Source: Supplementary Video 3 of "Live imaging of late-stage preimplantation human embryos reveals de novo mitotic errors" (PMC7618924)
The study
The authors electroporate mRNA into mouse embryos and donated human embryos to label nuclei, film them by light-sheet microscopy up to and through the blastocyst stage, and follow labelled cells through division.

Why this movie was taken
It gives example divisions from mouse and human blastocysts. The embryos express H2B-mCherry, a fluorescent histone that marks DNA, shown here in grey/white. Labelling is mosaic, so not every cell is visible. Text cards introduce the clips; the first names mouse. The cell's position in the embryo is shown at low magnification, followed by a magnified view of the cell dividing. Red arrows were added by the authors. In the study, images were taken every 15 min at 2 µm z spacing; whether these clips are projections or single slices is not stated. The clock is in hh:mm and may restart between clips. A scale bar is drawn, but its length is not given for this movie.

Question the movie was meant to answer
How do the chromosomes behave as blastocyst cells of each species divide, and where does all the labelled DNA end up?

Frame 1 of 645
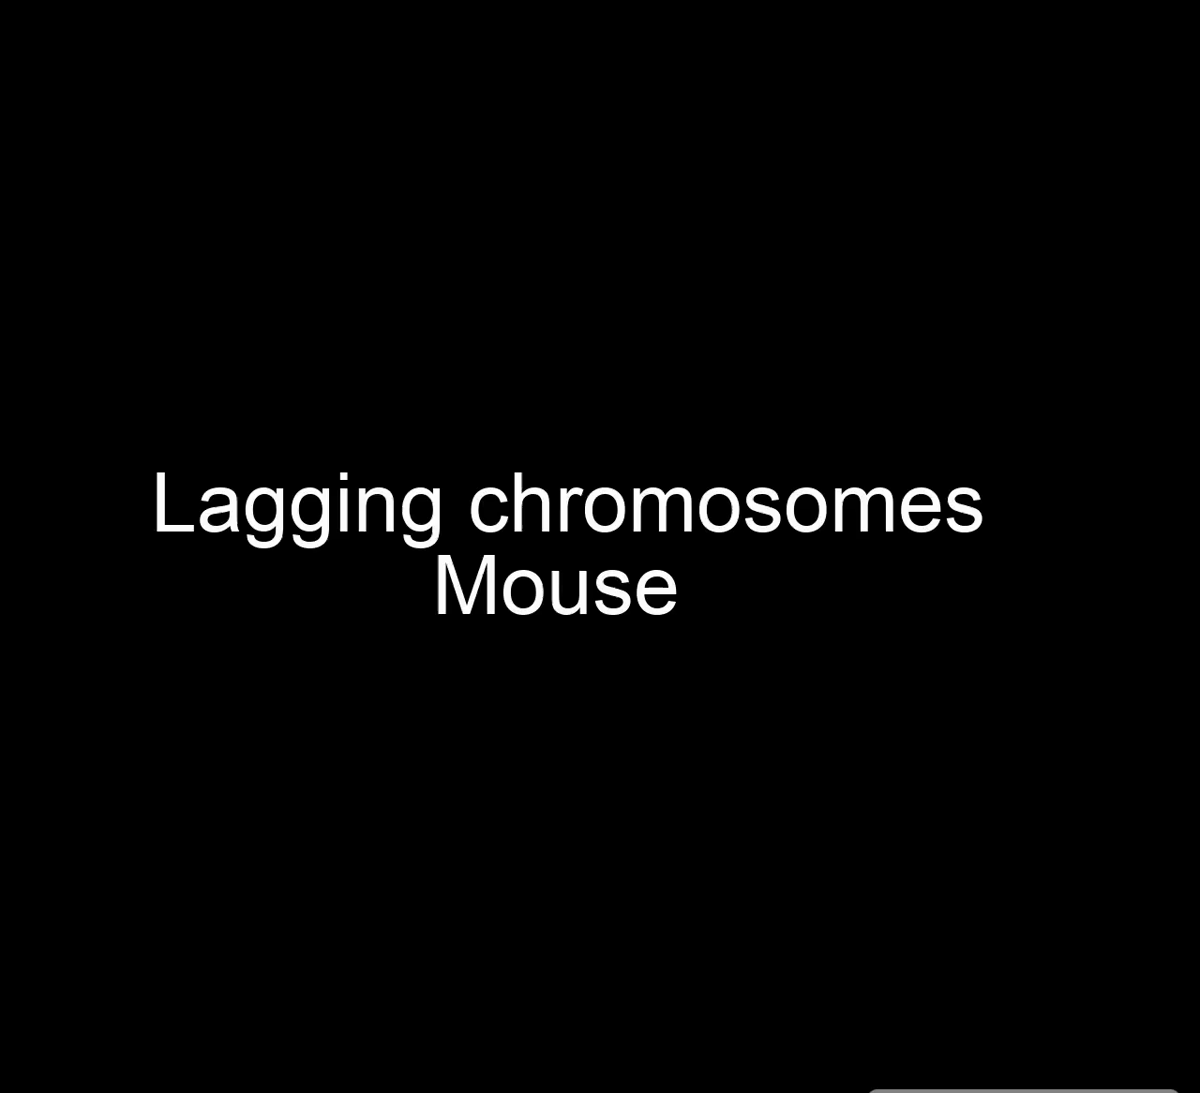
The system is the mouse blastocyst, an outer trophectoderm epithelium surrounding a fluid-filled cavity and an inner cell mass, whose cells must copy and share out their genome at every division. Normally, chromosomes condense, sister kinetochores attach to microtubules from opposite spindle poles, and the spindle assembly checkpoint delays anaphase until kinetochores are attached. Separase then cuts cohesin, and the sisters move apart as two compact sets that decondense into two nuclei.

The authors' card, "Lagging chromosomes", announces a failure of that process. In other cells, a common cause is merotelic attachment, in which one kinetochore is held by both poles; the checkpoint reads it as attached, so anaphase starts and that chromatid trails at the midzone. It may still rejoin a daughter nucleus, correctly or not, or acquire its own envelope as a micronucleus, whose DNA is prone to damage. H2B-mCherry can reveal stray chromatin, but not the attachment that caused it, and 15-min sampling may miss a brief lag.

No cell is visible yet, since this frame holds only the card, so the embryo's stage, the dividing cell's lineage and the state of its chromosomes remain to be seen.

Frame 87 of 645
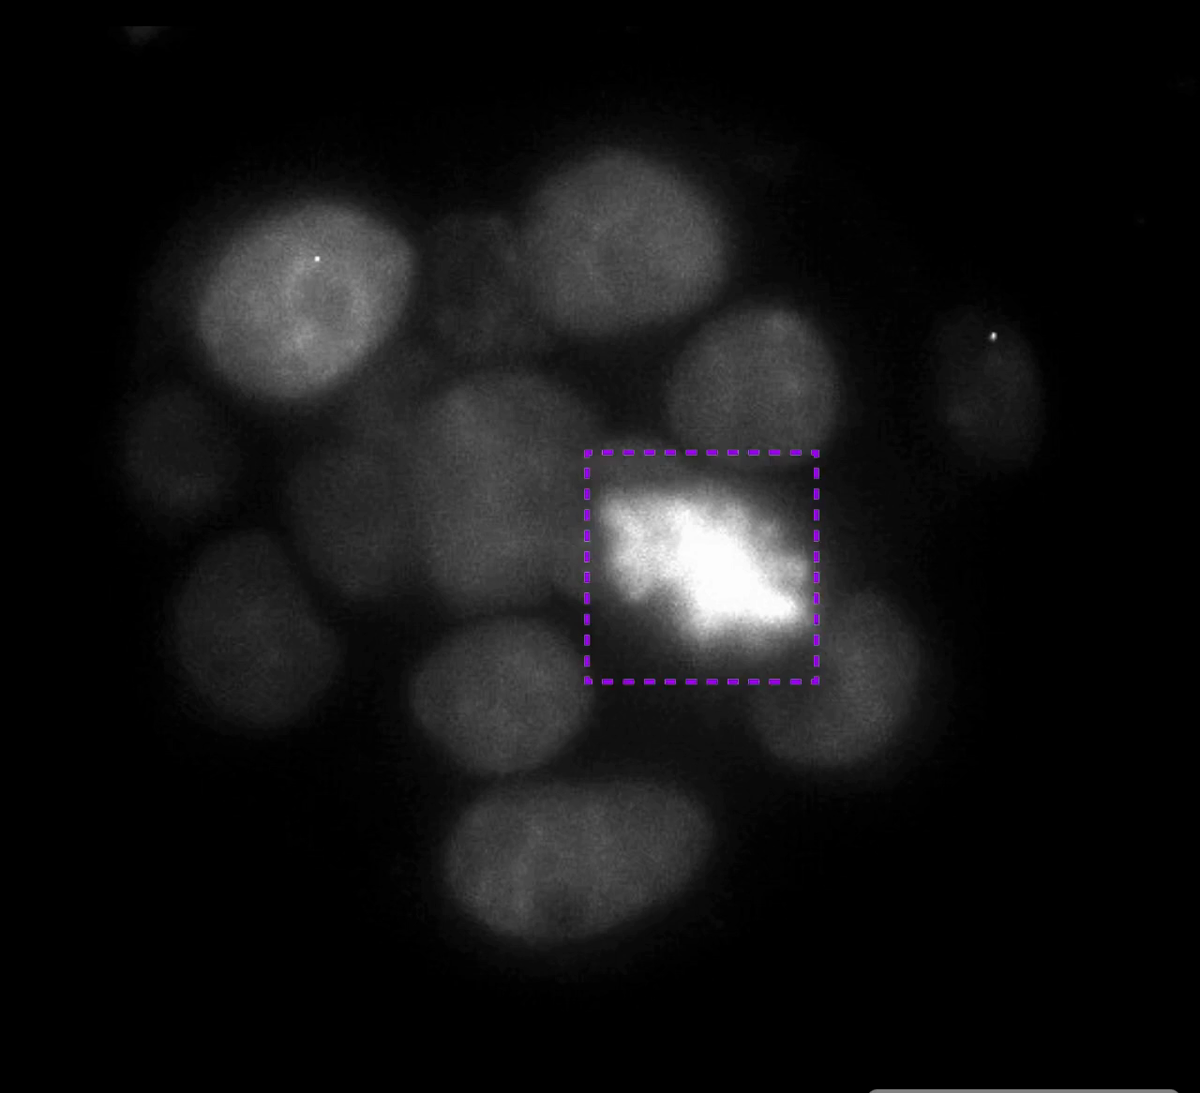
One blastocyst cell has entered mitosis while its labelled neighbours remain in interphase, so divisions here are not synchronous. In the boxed cell, H2B-mCherry marks a dense, ragged mass with knobbly edges, probably condensed chromosome arms. The surrounding nuclei are smooth and dim, some with darker areas that are probably nucleoli.

Condensin-driven compaction packs the histone into a smaller volume and so brightens it; this cell may also carry more reporter, since labelling is mosaic.

The chromatin forms one broad, elongated mass rather than two separate sets, which fits prometaphase or a metaphase plate seen obliquely. At this stage kinetochores would be capturing microtubules and correcting faulty attachments, but the spindle is unlabelled. The signal is saturated, so a misaligned chromosome could be hidden, and lagging cannot be judged before the sisters separate. The cell lies among other nuclei in this view, which alone does not settle whether it is trophectoderm or inner cell mass.

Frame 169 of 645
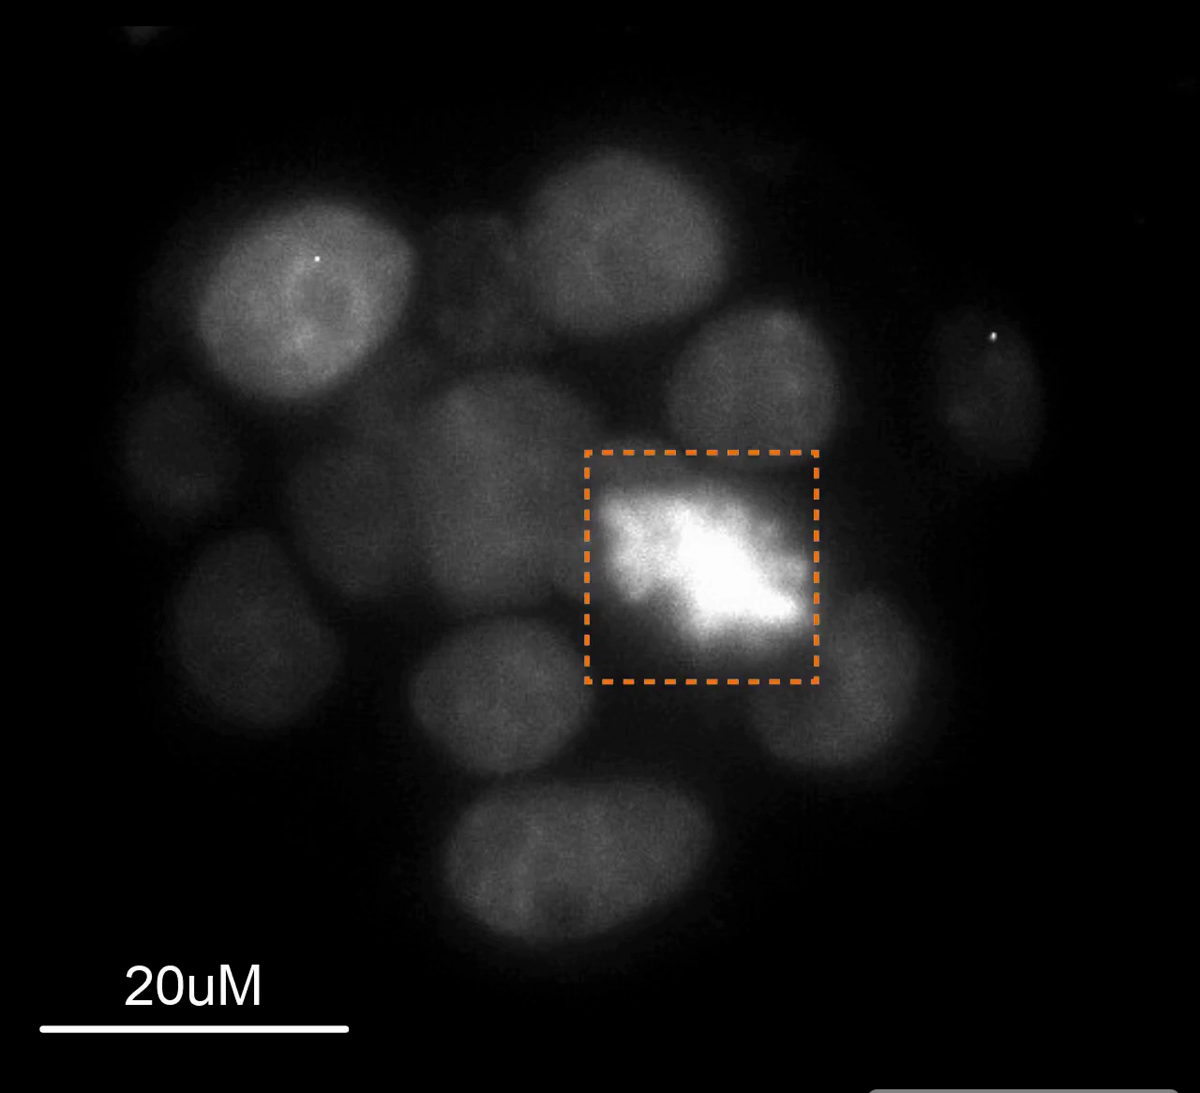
The dividing cell and its neighbours show no biological change. The same time point is being held on screen, so the unchanged chromatin is not evidence of a mitotic arrest or checkpoint delay.

The new scale bar, labelled 20 "uM" (presumably µm), does give the structures a size. The neighbours' interphase nuclei are mostly about 10–17 µm across. The condensed H2B-mCherry mass is roughly 15 µm long and 8–9 µm wide, though saturation probably inflates both values. A well-aligned metaphase plate seen edge-on is usually only a few micrometres thick, so this width supports the earlier reading: either the chromosomes are still congressing in prometaphase, or the plate is tilted toward the viewer. Early anaphase with overlapping sets is less likely but not excluded.

No separated sister sets or isolated chromatin can be seen, so the lagging announced by the card has yet to be shown.

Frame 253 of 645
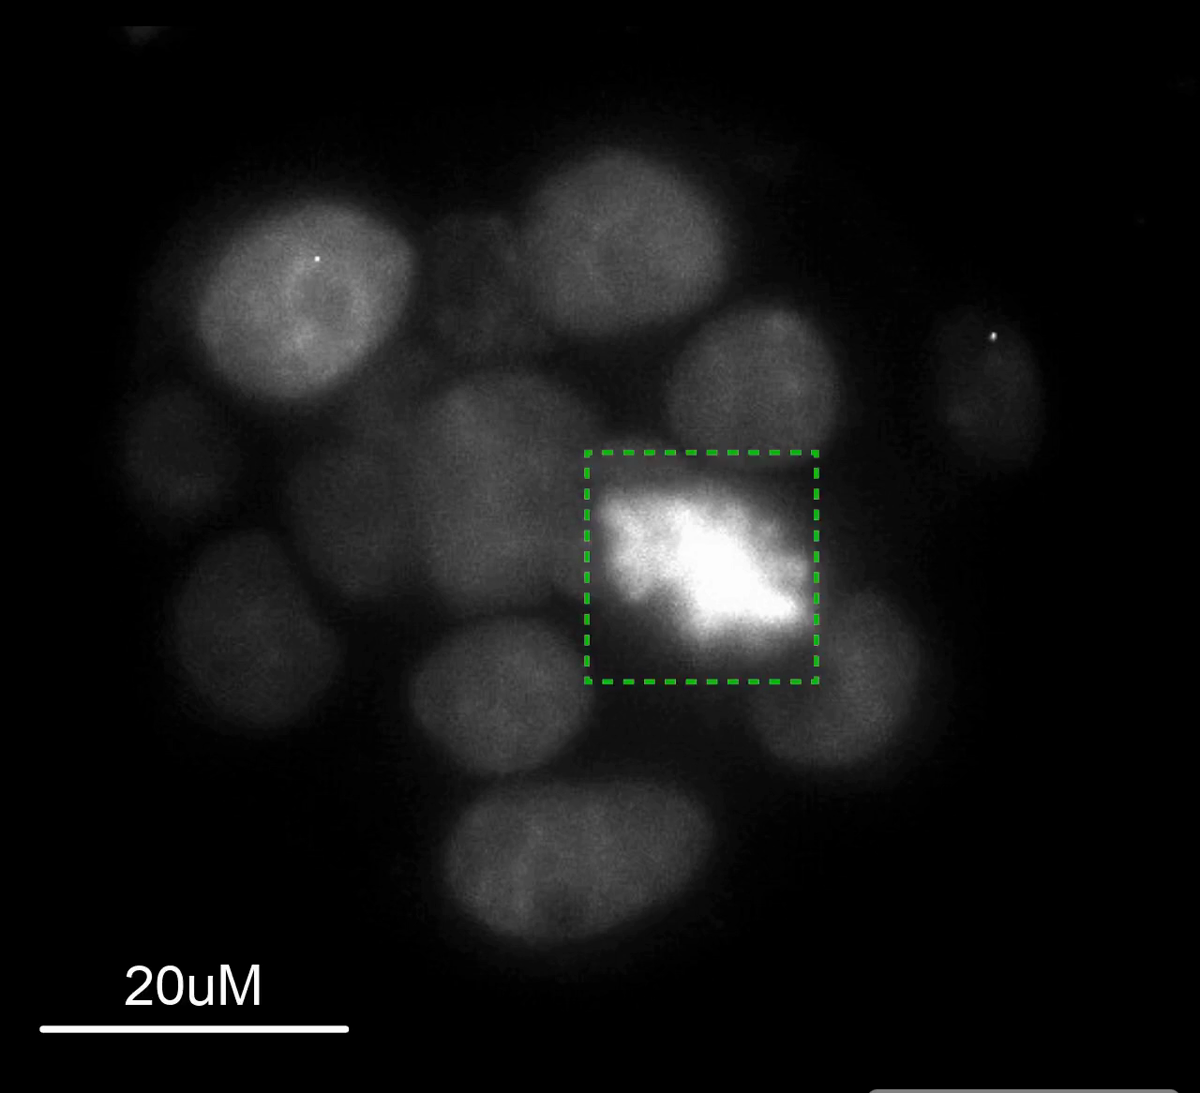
The dividing cell has not advanced: its condensed chromosomes and the surrounding interphase nuclei are identical in every detail, down to the knobbly arm-like projections. In a living cell this would be implausible, because chromosomes in prometaphase or metaphase keep shifting as kinetochores are pulled, and the whole chromatin mass often rotates with its spindle. The same time point is therefore still on display to locate the cell, with only the authors' box changing. No biological time has passed, so nothing can be said about how long this cell spends in mitosis or whether its checkpoint is active.

The prometaphase or tilted-metaphase reading stands, untested. Two separated sister sets, with or without chromatin left between them, would be the first evidence on segregation.

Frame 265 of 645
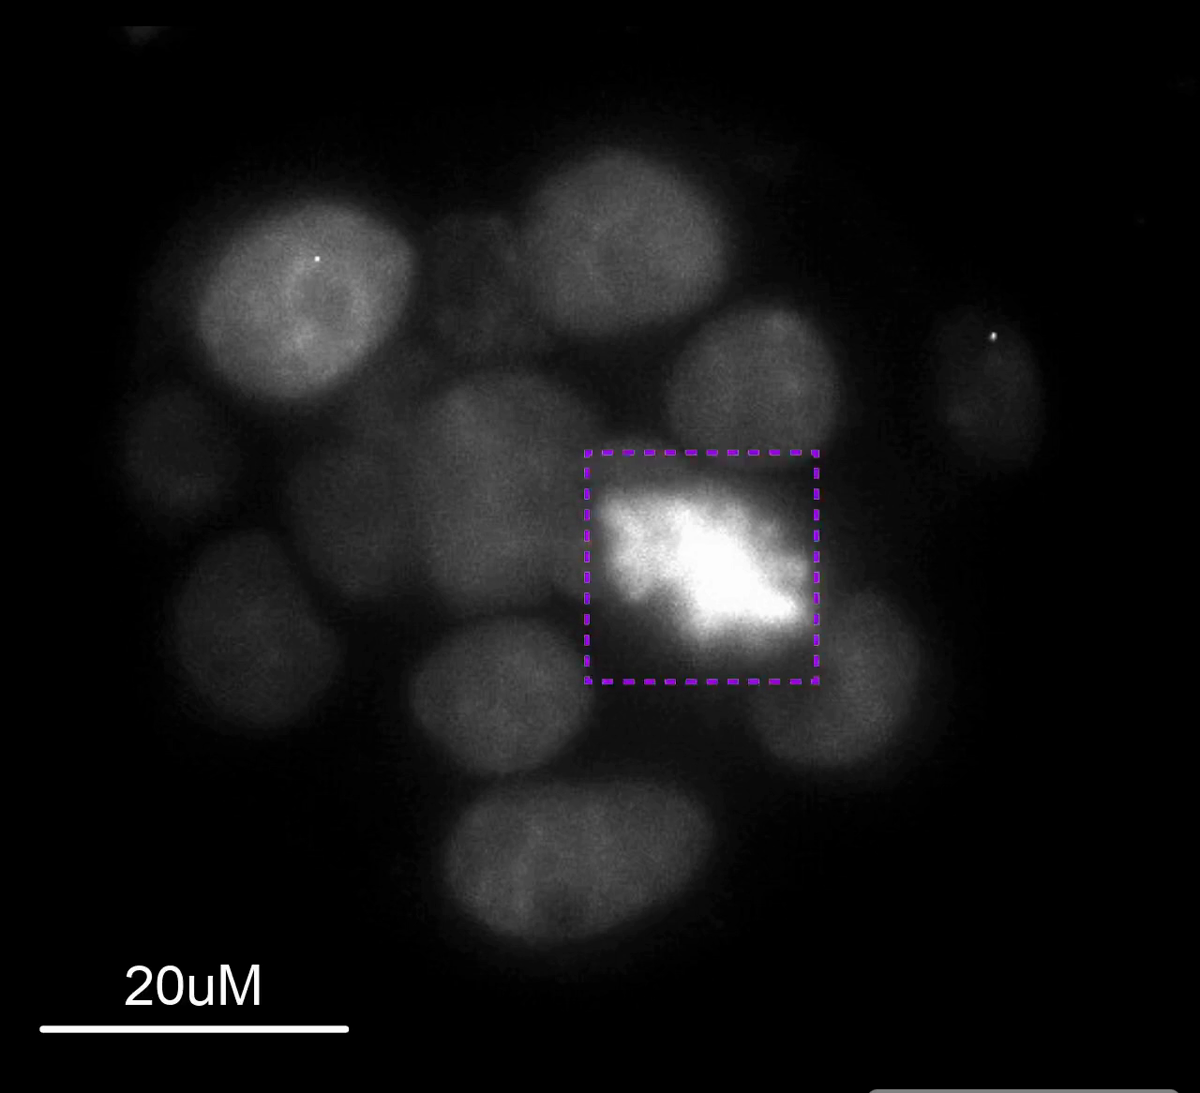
The dividing cell and its interphase neighbours have not changed: the same time point is still held, and only the authors' outline around the cell differs. The condensed H2B-mCherry chromatin keeps its exact outline, so this interval says nothing about chromosome congression, anaphase onset or mitotic duration. The chromosomes remain one joined mass, and the prometaphase or tilted-metaphase reading is neither strengthened nor weakened. Whether any chromatid lags is still unknown.

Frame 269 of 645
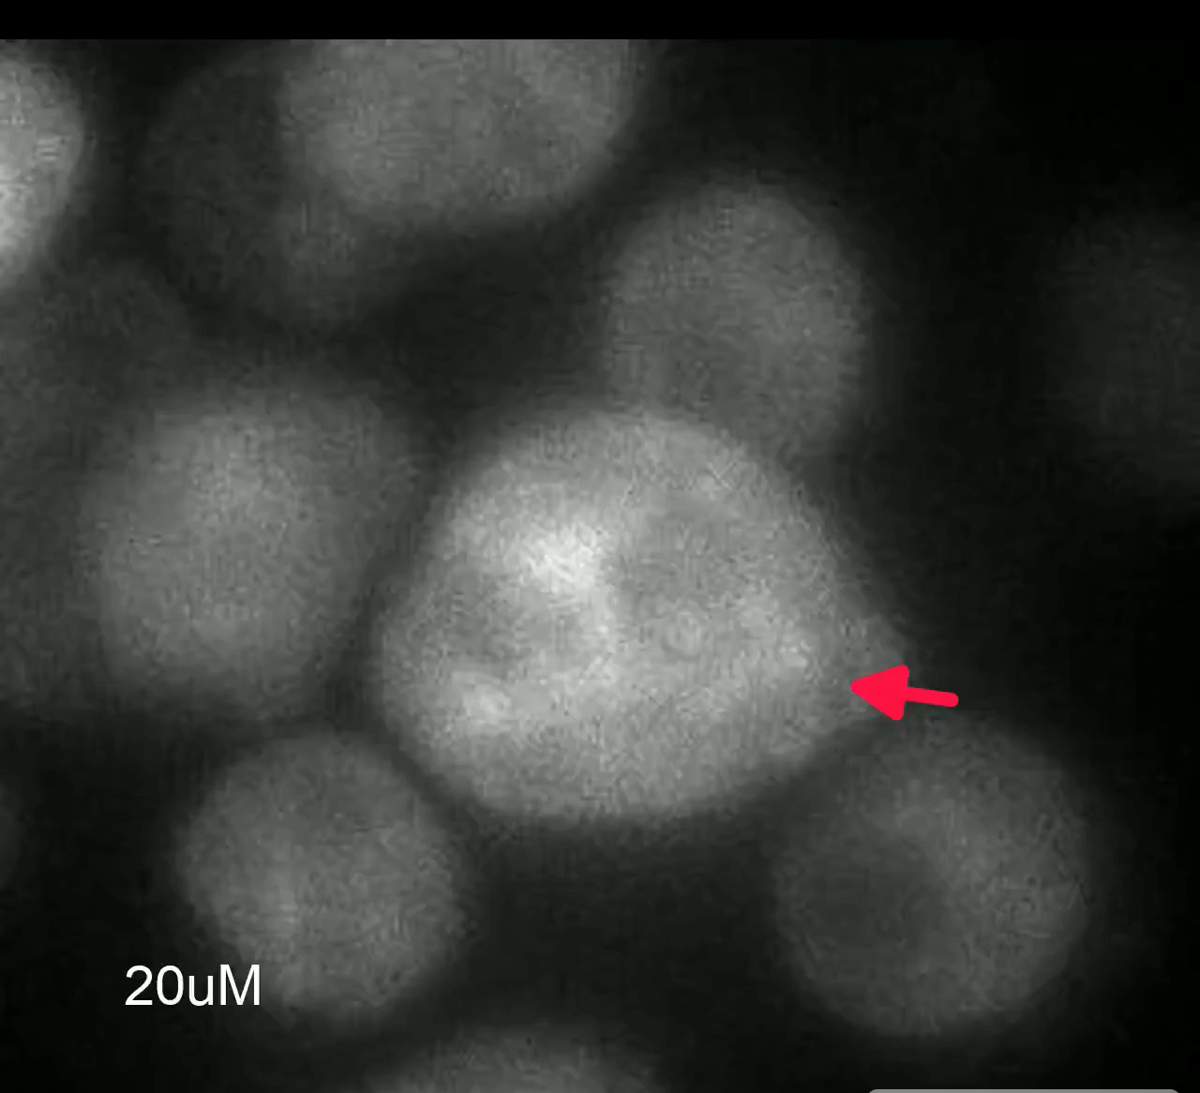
The cell now appears in interphase, most likely because the magnified clip starts before the division. Its neighbours keep roughly the same arrangement, which supports this being the boxed cell. A live cell would not go straight from condensed chromosomes to one intact nucleus, unless it had exited mitosis without separating them, which cannot be strictly excluded because no clock is visible.

H2B-mCherry fills a single smooth-edged nucleus, so its envelope is probably intact and condensation has not obviously begun. Brighter patches are probably chromocentres, where mouse pericentromeric heterochromatin clusters, and darker zones are probably nucleoli. The nucleus is about 1.5–2 times as wide as several neighbours. Replicated G2 DNA may contribute, but doubling a sphere's volume widens it only about 26%, so flattening or higher ploidy are other possibilities.

The arrow marks the cell at its tapered nuclear edge; no separate chromatin body is clear there. Segregation has yet to be shown.

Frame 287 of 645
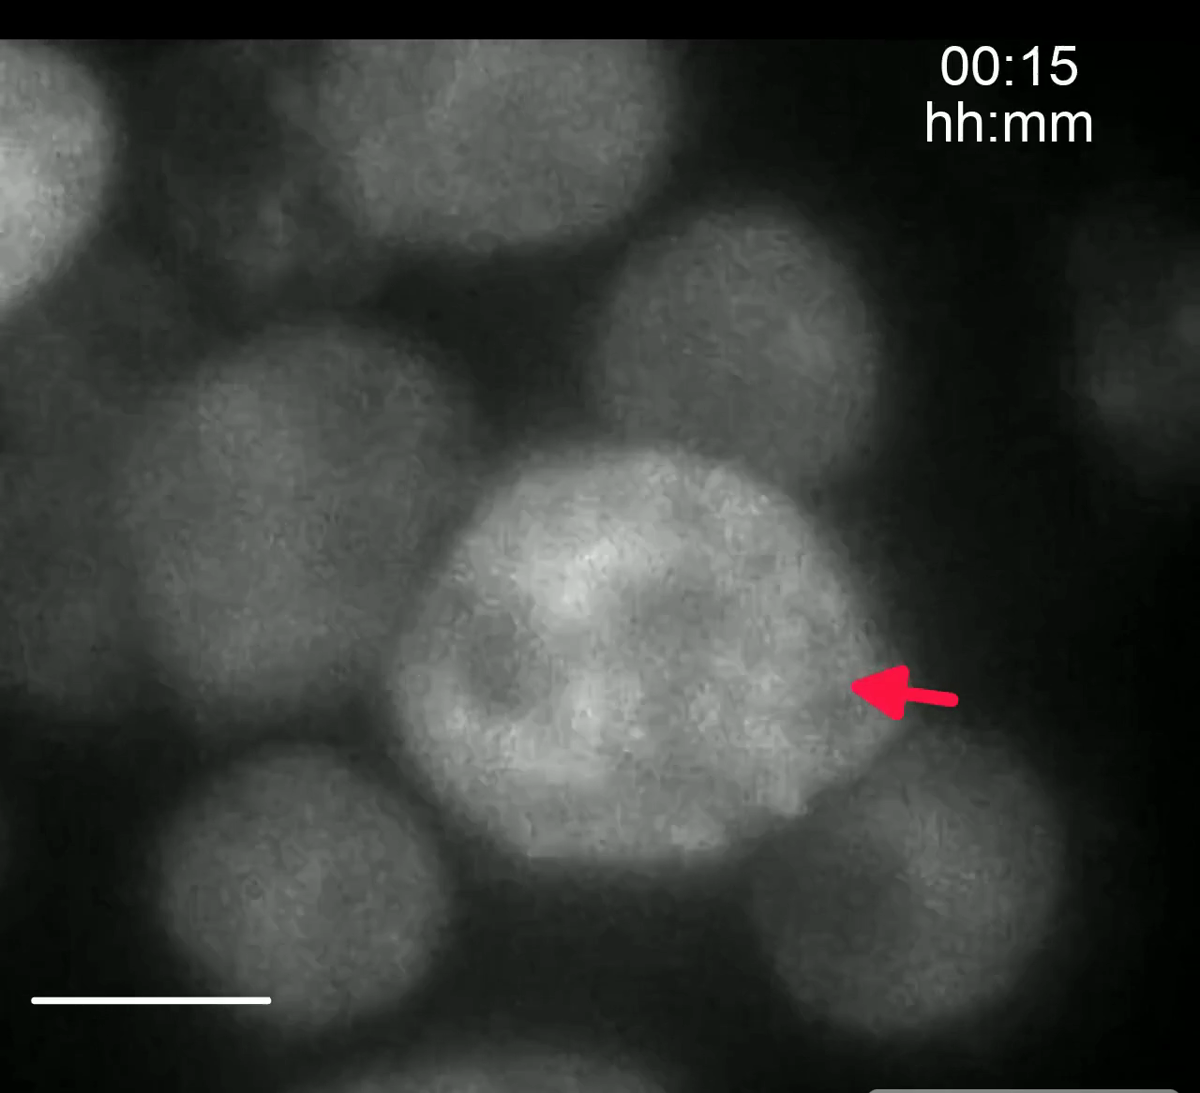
The arrowed cell is probably entering prophase: its H2B-mCherry chromatin is becoming coarser and patchier while staying within one nucleus. In early prophase, rising Cdk1 activity and condensin II begin compacting chromosomes inside an intact envelope, which would fit clumps forming both in the interior and along a now slightly bumpy nuclear edge. The neighbouring nuclei stay comparatively smooth, so this looks specific to this cell, although a small shift in focus could also reveal different chromatin texture.

A dark, rounded zone, probably a nucleolus, remains and is better defined. Nucleoli normally disassemble by late prophase, so this favours an early stage. The nuclear tip under the arrow becomes blunter, with no separate chromatin fragment there, so the arrow seems to follow the cell rather than mark a lagging chromosome.

The clock, now visible, starts at 00:00 with this intact nucleus, supporting the view that the magnified clip begins before division. Each new image appears just before its own stamp, so this one, the third in the clip, belongs to 00:30 although 00:15 is still showing; coarsening is slight at the second image and clear at the third. Segregation has not started.

